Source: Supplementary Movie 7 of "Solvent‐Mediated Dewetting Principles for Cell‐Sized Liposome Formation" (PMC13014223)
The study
The authors make water-in-oil-in-water double emulsion droplets in a microfluidic chip as templates for cell-sized liposomes, and test how loss of the lipid solvent and mechanical force affect the oil shell. No living cells are involved. Each droplet has an aqueous core (PEG, Alexa Fluor 488), a thin shell of hexanol and paraffin oil (standard mix 60:40) carrying DOPC lipid and a little rhodamine lipid, and an aqueous outer phase (glycerol, normally with poloxamer 188). Hexanol dissolves lipids well, is slightly water-soluble and can evaporate; paraffin oil is a poor lipid solvent.

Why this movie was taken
To watch droplets in a thin glass chamber (about 120 µm high, side walls of double-sided tape) left open to air rather than sealed. The view is transmitted light, so the dyes are not seen as colours. The printed label marks the open outlet, along the top edge. Single panel; scale bar 100 µm. Droplets are typically 60–80 µm across. Done at 21–23 °C. No clock is printed and the frame interval is not stated.

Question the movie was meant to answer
What happens to the droplets and their oil, in shape and in position, near an outlet open to air?

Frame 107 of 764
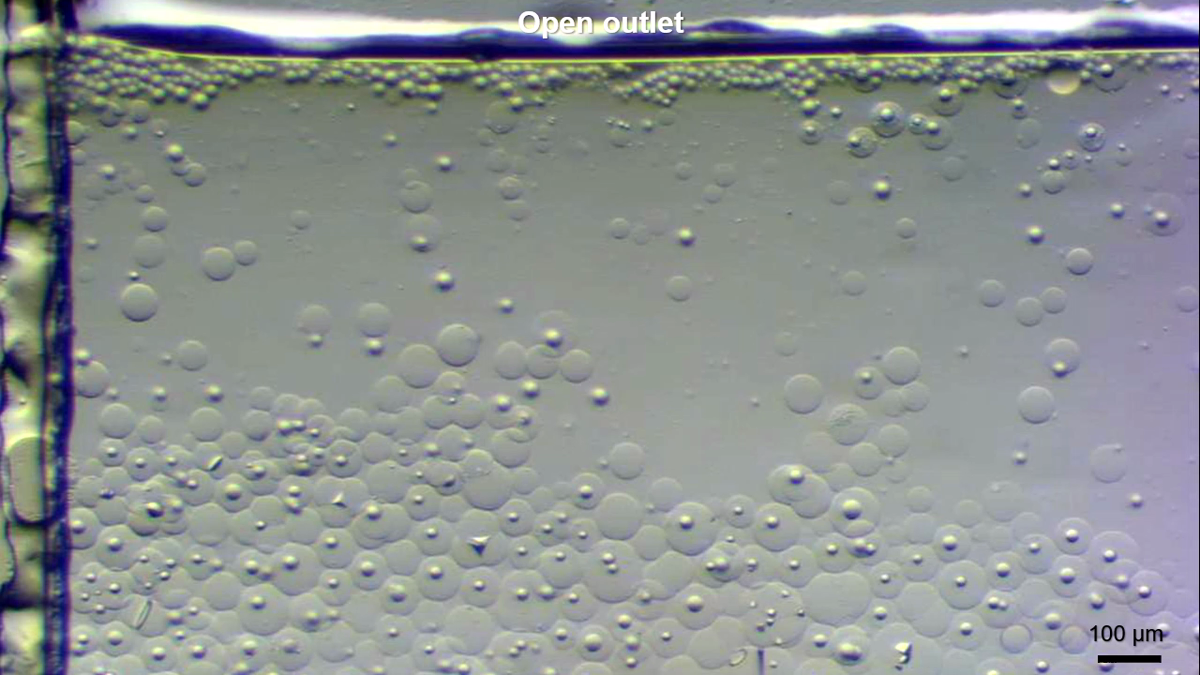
Each droplet here is a liposome precursor: a PEG-filled aqueous core wrapped in hexanol and paraffin oil carrying DOPC. As hexanol leaves into the surrounding water, and from there into air, the remaining oil becomes a poorer lipid solvent. In this kind of system, the two lipid-coated interfaces then tend to adhere and the oil dewets, gathering into a pocket that may detach and leave a bilayer-bounded core. The open outlet should act as a hexanol sink, so the experiment asks whether it hastens dewetting and whether evaporation-driven or surface-tension-driven flow also moves the droplets.

Dewetting is already well advanced. Many cores are faint, low-contrast discs, each with a small, strongly refracting bead, probably its collected oil, lying over the disc or at its edge. Other discs show no bead and are candidate liposomes, though transmitted light cannot prove a bilayer or exclude a thin oil film. The cores crowd together away from the outlet and are sparse nearer it, while roughly 20 µm beads, most without a visible core, pack several deep along the air–water meniscus. Oil and cores are therefore already partly segregated, but a single frame cannot show whether the beads detached there or were carried there.

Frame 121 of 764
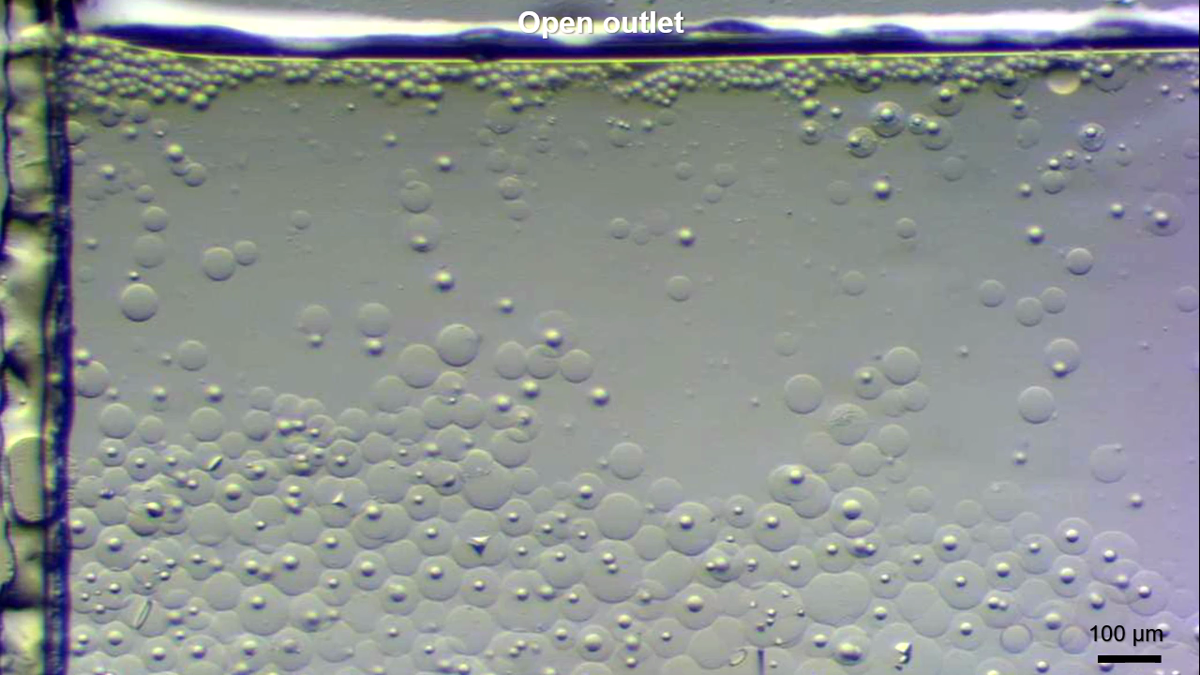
This interval tells us nothing about how fast the system moves, because the picture is held still: cores, beads and even the faintest specks keep exactly the same places and focus. Absence of motion here is therefore no evidence that the flow is weak or that the droplets are at rest, and an unchanged bead size is no evidence that hexanol loss has ended.

The arrangement itself can still be read. Many beads sit near the middle of their cores, probably because the oil is buoyant and rests on top, so overlap alone does not show whether a bead is still attached. Others touch the rim of a core on the side away from the meniscus, where oil lagging behind a moving core would lie, though a still picture cannot show that the two are joined.

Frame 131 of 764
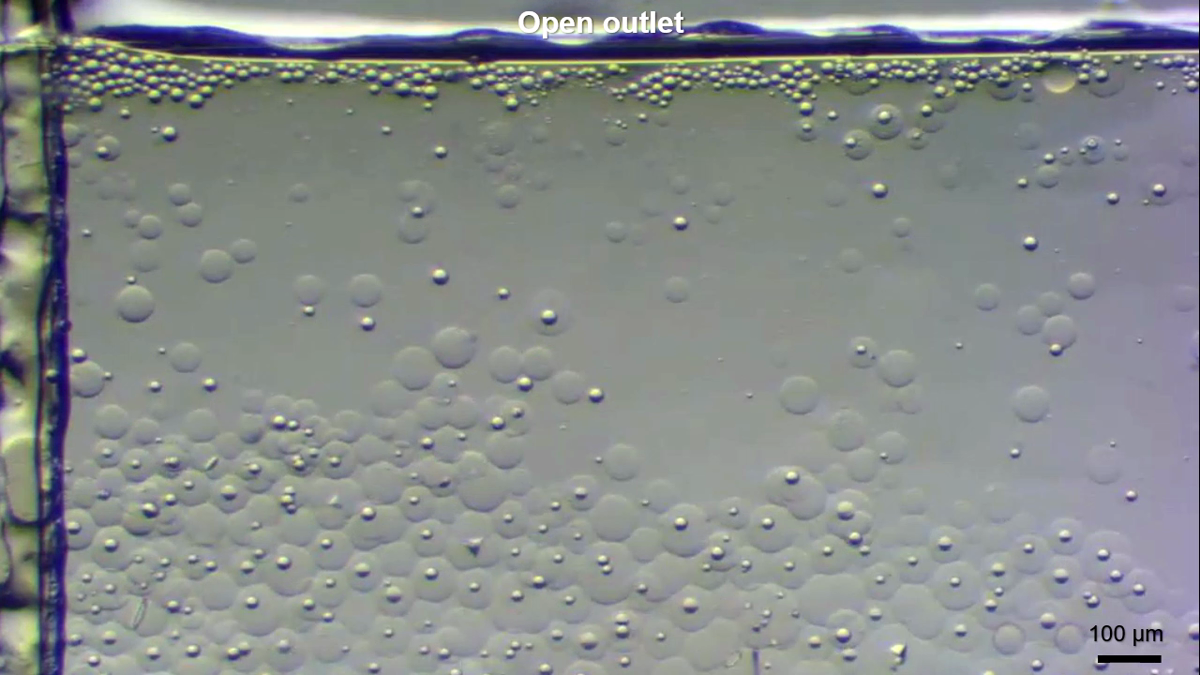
Objects near the outlet have now moved, and not all the same way. Free oil beads in the sparse zone mostly lie about 20–50 µm closer to the meniscus, while a pair of cores near the tape wall is displaced some 45–60 µm away from it as the neighbouring bead goes outward. Displacement fades with distance, and the crowded cores hold their positions. All of this appears in one step after the held picture, so an unknown time has passed.

If evaporation only drew water toward the outlet, everything would drift outward. Opposed motion instead suggests a recirculating flow. Water and hexanol loss at the meniscus could drive it through surface-tension gradients or by leaving a denser, glycerol-rich solution that sinks and returns below; the view does not separate these. Buoyant beads would ride one layer and PEG-filled cores another; a few exceptions, such as a small core moving outward, could sit at an intermediate height. The beads sharpen as the cores fade, a refocus that supports different depths rather than new dewetting. One bead slides past its core, and another that touched a core's trailing rim now stands some 15 µm behind, so neither is rigidly joined.

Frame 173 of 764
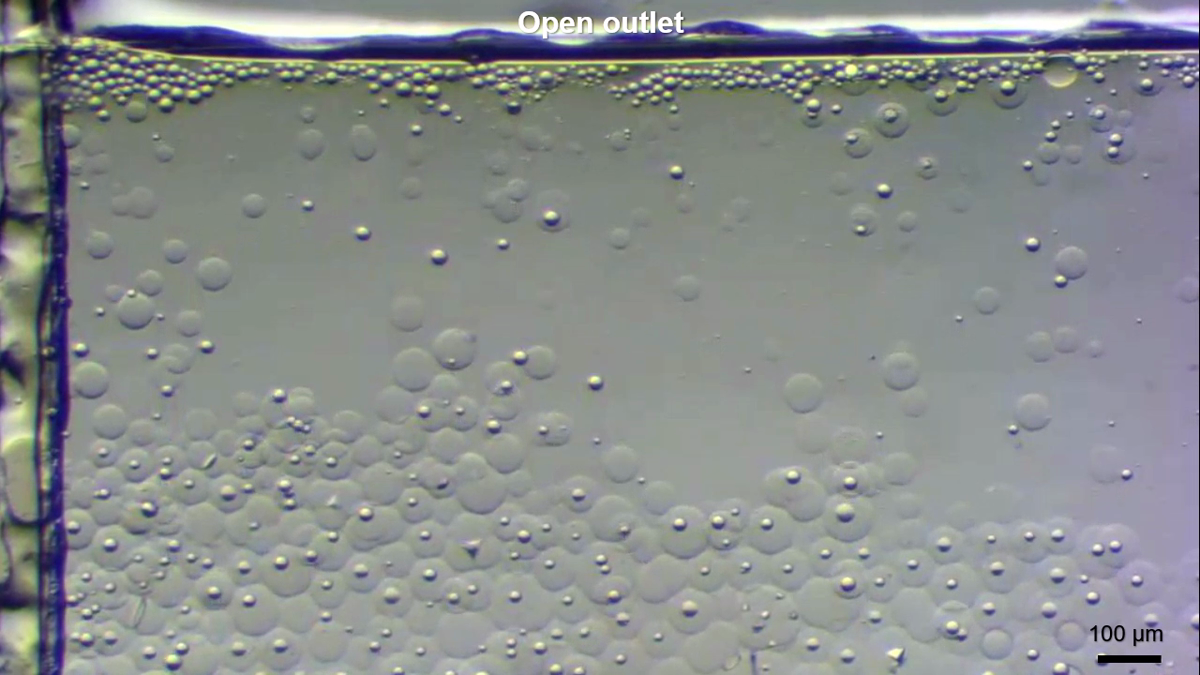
Recirculation near the outlet continues, and it is parting cores from oil that touched them. In the tape-wall half, two cores run about 230 µm toward the meniscus, each leaving behind a bead that lay at or close to its trailing rim; those beads advance only some 140–165 µm, and clear gaps of roughly 65 and 100 µm open. This is what shearing a weakly held oil pocket off its core would look like, although beads merely lying at another height would fall behind too. The cores also become egg-shaped along the flow as they near the meniscus while the beads stay round, so the cores are probably soft and are being stretched.

A nearby core travels roughly 140 µm the other way, and similar opposed traffic occurs toward the far side. My suggestion that beads ride one layer and cores the other was therefore too simple.

Height in the chamber probably matters more than identity: beads against the ceiling would be slowed by wall drag, cores at mid-depth would move faster, and lower ones would return. Flow is also patchy, since some beads farther along the meniscus hardly move.

A few beads travel with their cores, consistent with attachment but also with shared flow. In the crowd, cores hold while some beads creep tens of micrometres outward. I see no bead fusion.

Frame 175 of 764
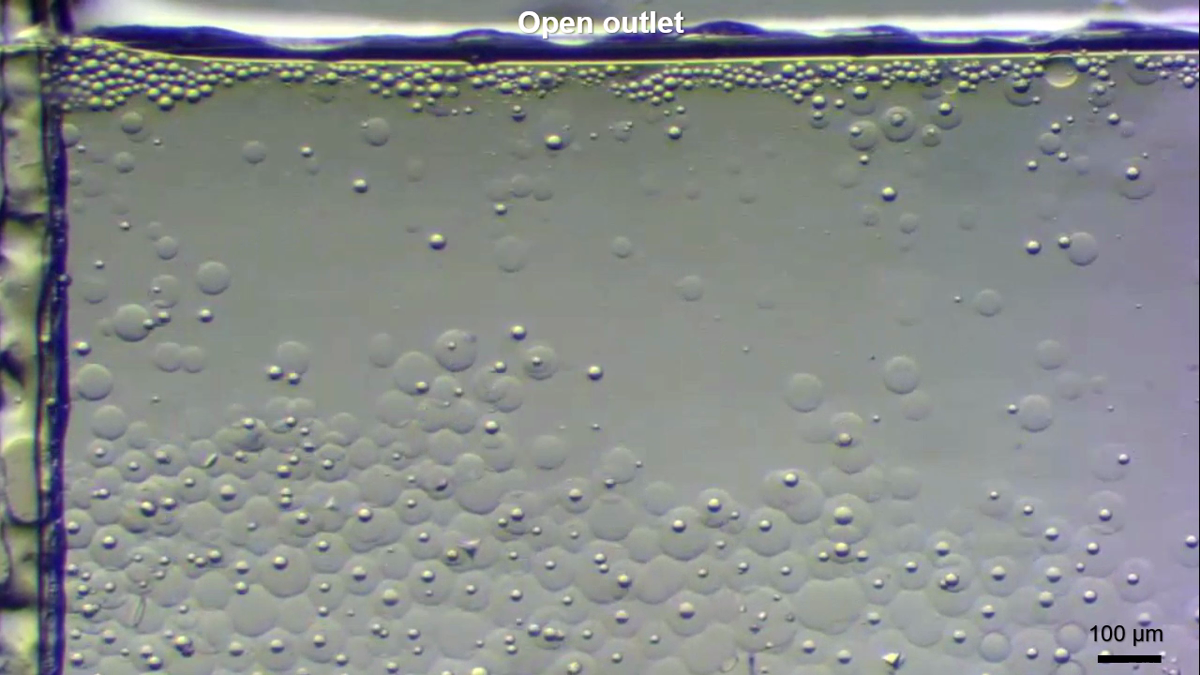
Oil beads in the tape-wall half are farther outward again, many by about 25–85 µm, while several large isolated cores stay within about 20 µm of where they were. A small core beside them still advances nearly 90 µm, so the flow seems to sort objects by height and local position rather than simply by oil or core.

The crowd is now yielding too: at its outer edge toward the far side, several core–bead pairs move some 40–70 µm into the clear zone while immediate neighbours barely shift. Moving as pairs suggests that oil is still attached there, whereas just ahead a bead shifts about 30 µm past a stationary core, either free or sliding over its surface.

So much displacement in two frames almost certainly means skipped time. Free beads cover in this one step about what took them ten steps just before, in the same directions, as an unchanged flow would produce across a gap. Uneven displacement excludes a simple stage shift. I see no clear new dewetting.

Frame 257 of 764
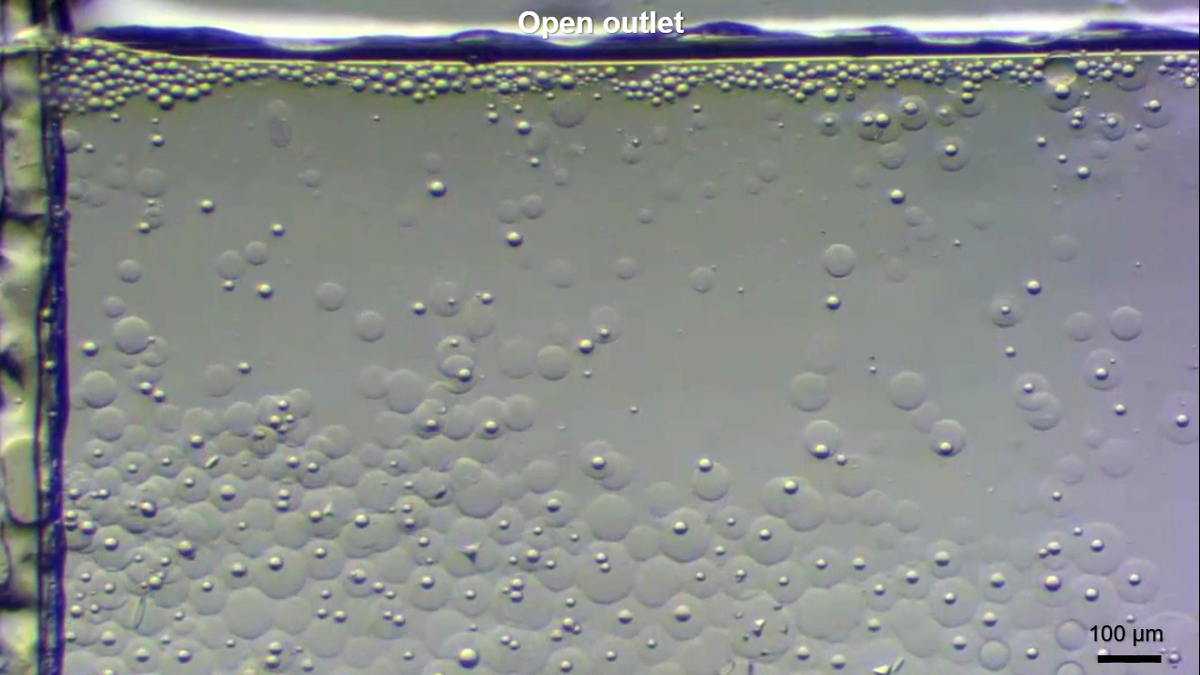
Recirculation near the outlet is now continuous, and its opposed streams pull some cores and oil beads apart. At the crowd's edge in the tape-wall half, a core touching two beads runs about 370 µm toward the meniscus, while the beads advance only about 240 and 130 µm. Farther along, another core gradually outruns the bead over it until a clear gap opens. Those beads were either merely stacked or weakly attached and sheared off; transmitted light cannot say which. My reading of paired motion as attachment was therefore too confident, though two other pairs stay together over roughly 115–160 µm.

The core that shed its two beads also changes shape: nearly round on leaving the crowd, it lengthens to almost twice its width as it slows close to the meniscus, while free beads nearby stay round. A soft, slack membrane stretched where the flow turns would do this; an overlapping vesicle could exaggerate it.

Other cores return 160–300 µm toward the crowd, and one overlaps an outgoing core in passing without either turning aside, good evidence that the streams run at different heights. Deep in the crowd, cores hold their neighbours while some beads creep over them.

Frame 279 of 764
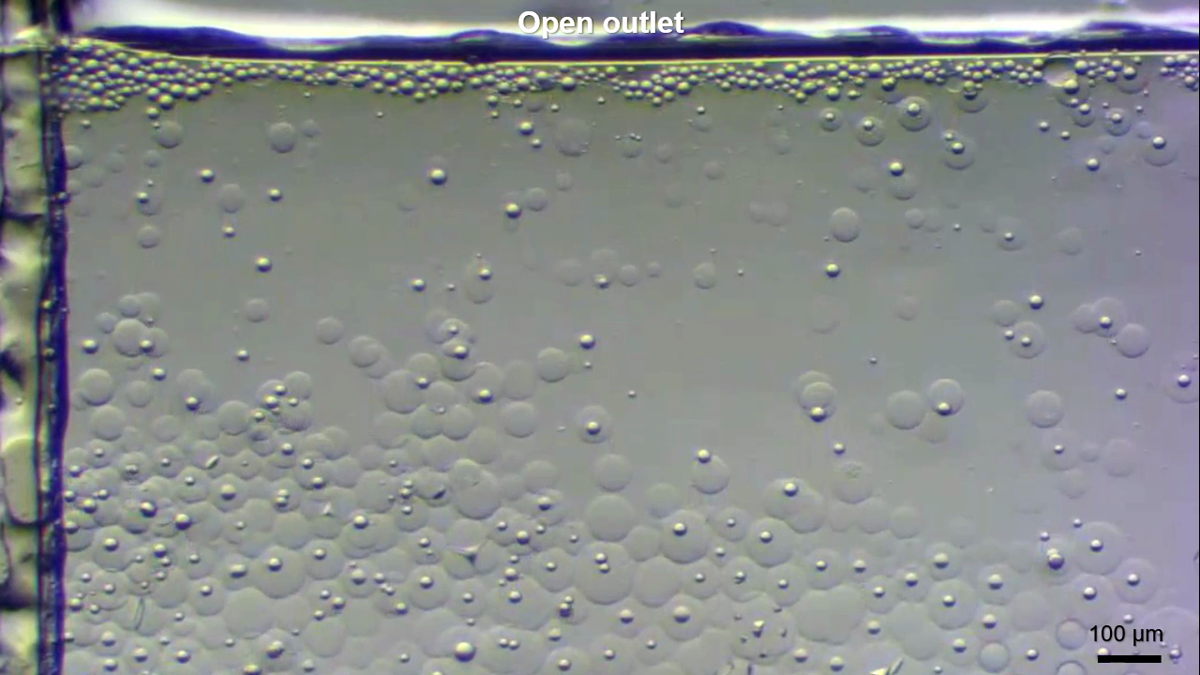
Cores that carry oil and cores without a visible bead are now partly sorted by the recirculating flow. In the far half, at least five core–bead pairs move outward by about 60–115 µm, while several beadless cores beside them hold still or drift back about 30 µm. Attached oil probably buoys its core into the outward stream. The sorting is incomplete: one beadless core moves outward nearly 60 µm, and a pair near the meniscus retreats by a similar distance.

The fastest pair overtakes a free bead that is drifting slightly inward, yet its own bead stays with its core. That supports attachment in this pair better than shared flow does, so my last note's doubt about paired motion does not apply equally to every pair. Elsewhere, an outgoing bead crosses an ingoing core and parts from it, so their brief overlap was only stacking at different heights.

The stretched core near the meniscus turns back and becomes almost round again, so its lengthening was reversible and probably imposed by the flow at the turn.

The crowd's interior largely holds, and I see no clear new detachment or bead fusion: flow is rearranging already dewetted droplets.

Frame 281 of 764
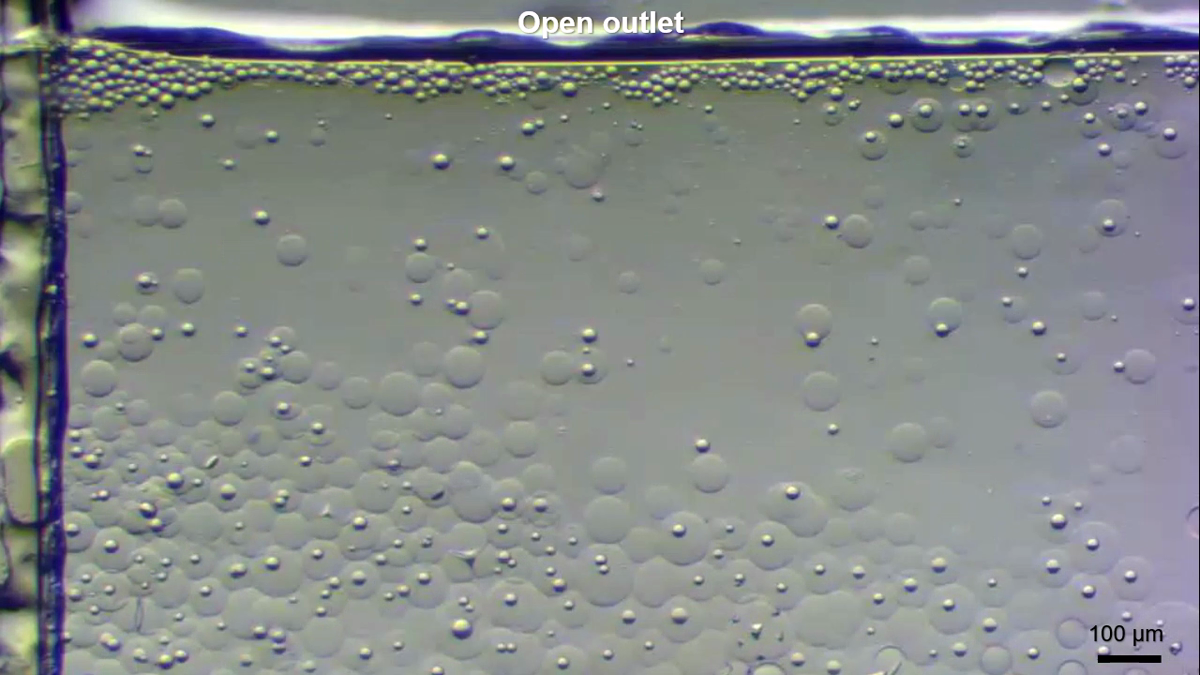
The recirculation has carried oil toward the meniscus and beadless cores back toward the crowd, almost all in one frame step; the next frame barely differs. Another such leap, with opposed directions and an unmoved crowd interior, again points to skipped time rather than a burst.

Sorting by oil cargo is clearer: in the far half, two core–bead pairs move outward together by about 120 µm, while beadless cores near them hold still or retreat by up to about 50 µm. In the tape-wall half, free beads advance roughly 65–90 µm, while a core near the meniscus returns over 100 µm. Oil buoyancy probably lifts its carriers into the outward upper stream.

At the crowd's edge, a large core now lies bare where a core and bead overlapped, and a bead sits about 70 µm outward. This could be detachment or unstacking; the skipped motion leaves their identities uncertain. Bead sizes show no clear change, so transport, not further oil shrinkage, dominates.

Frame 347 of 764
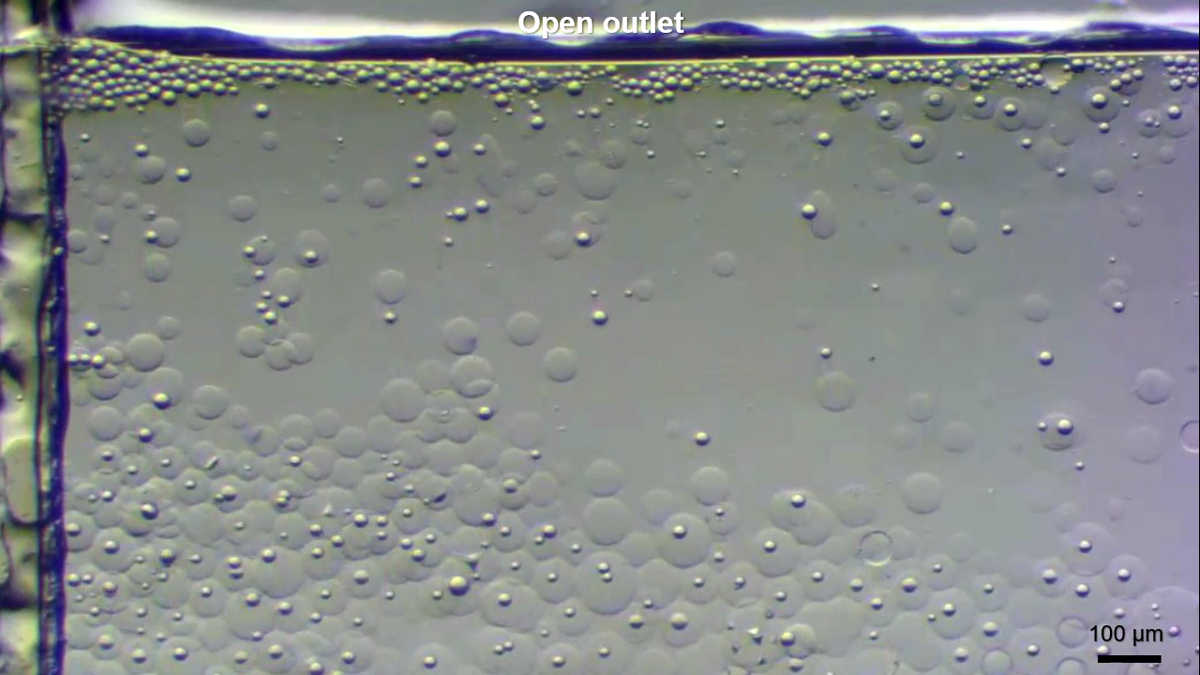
The recirculating flow is now testing which oil beads are really held by their cores, and several are not. Two touching beads in the crowd's tape-wall half separate: one stays over its packed core, probably anchored, while the other creeps about 130 µm outward across cores that barely move.

At the crowd's edge, a bead that touched an isolated core now stands some 30 µm clear. In the far half, two beads shift from the trailing to the leading side of their cores, moving about 190–210 µm outward, and one ends beside its core. Their paired motion was therefore weaker evidence of attachment than I suggested; oil may slide over a core before parting, or merely pass above it.

Shared transport still occurs: one core–bead pair leaves the crowd and travels about 275 µm, roughly twice as fast as nearby beads, consistent with wall drag slowing beads against the ceiling. Neighbouring beadless cores stay or drift back.

A sharp-rimmed, beadless droplet also slides about 170 µm outward across the stationary crowd. Its shading is the reverse of a bead's, as an intact thin oil shell would give, so it is probably a double emulsion that has not dewetted, floating above the packed cores. The pace is mostly even, except for larger steps about a third of the way through, probably skipped time. I see no bead fusion or clear shrinkage.

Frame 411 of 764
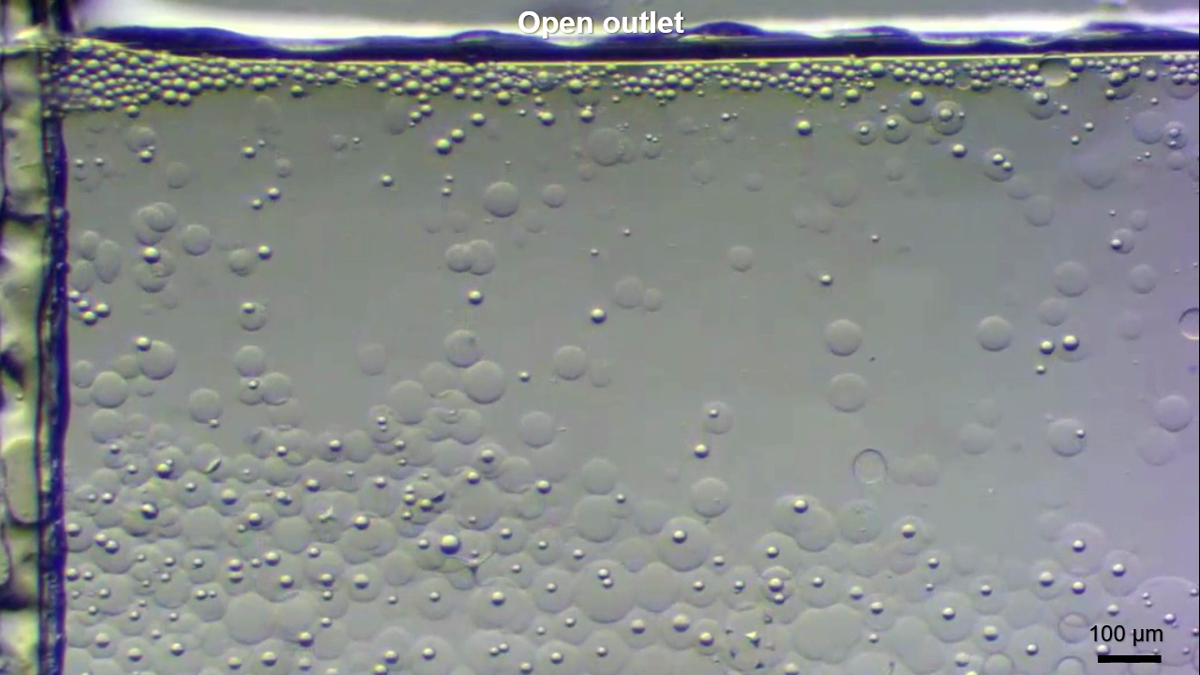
Recirculation continues at a steady pace, and its two streams keep separating oil from cores. In the far half, a bead and core that touched now part: the bead goes about 130 µm outward while a core, probably the same one, returns nearly 200 µm. My suggestion that such beads slide over their cores is therefore weaker; crossing counterstreams explain this pair better.

Farther along, another bead moves some 130 µm off a core that stays put, and a smaller bead from behind ends on that core, so overlap can be replaced without any attachment. In the tape-wall half, a bead and a blurred, ingoing core pass through each other's outlines, each travelling about 210 µm, as balanced flow at different heights predicts.

A few isolated beads barely move, probably held by the glass. Near the tape wall, three beads catch up with a fourth and cluster without fusing, suggesting that their lipid or poloxamer coats still resist coalescence.

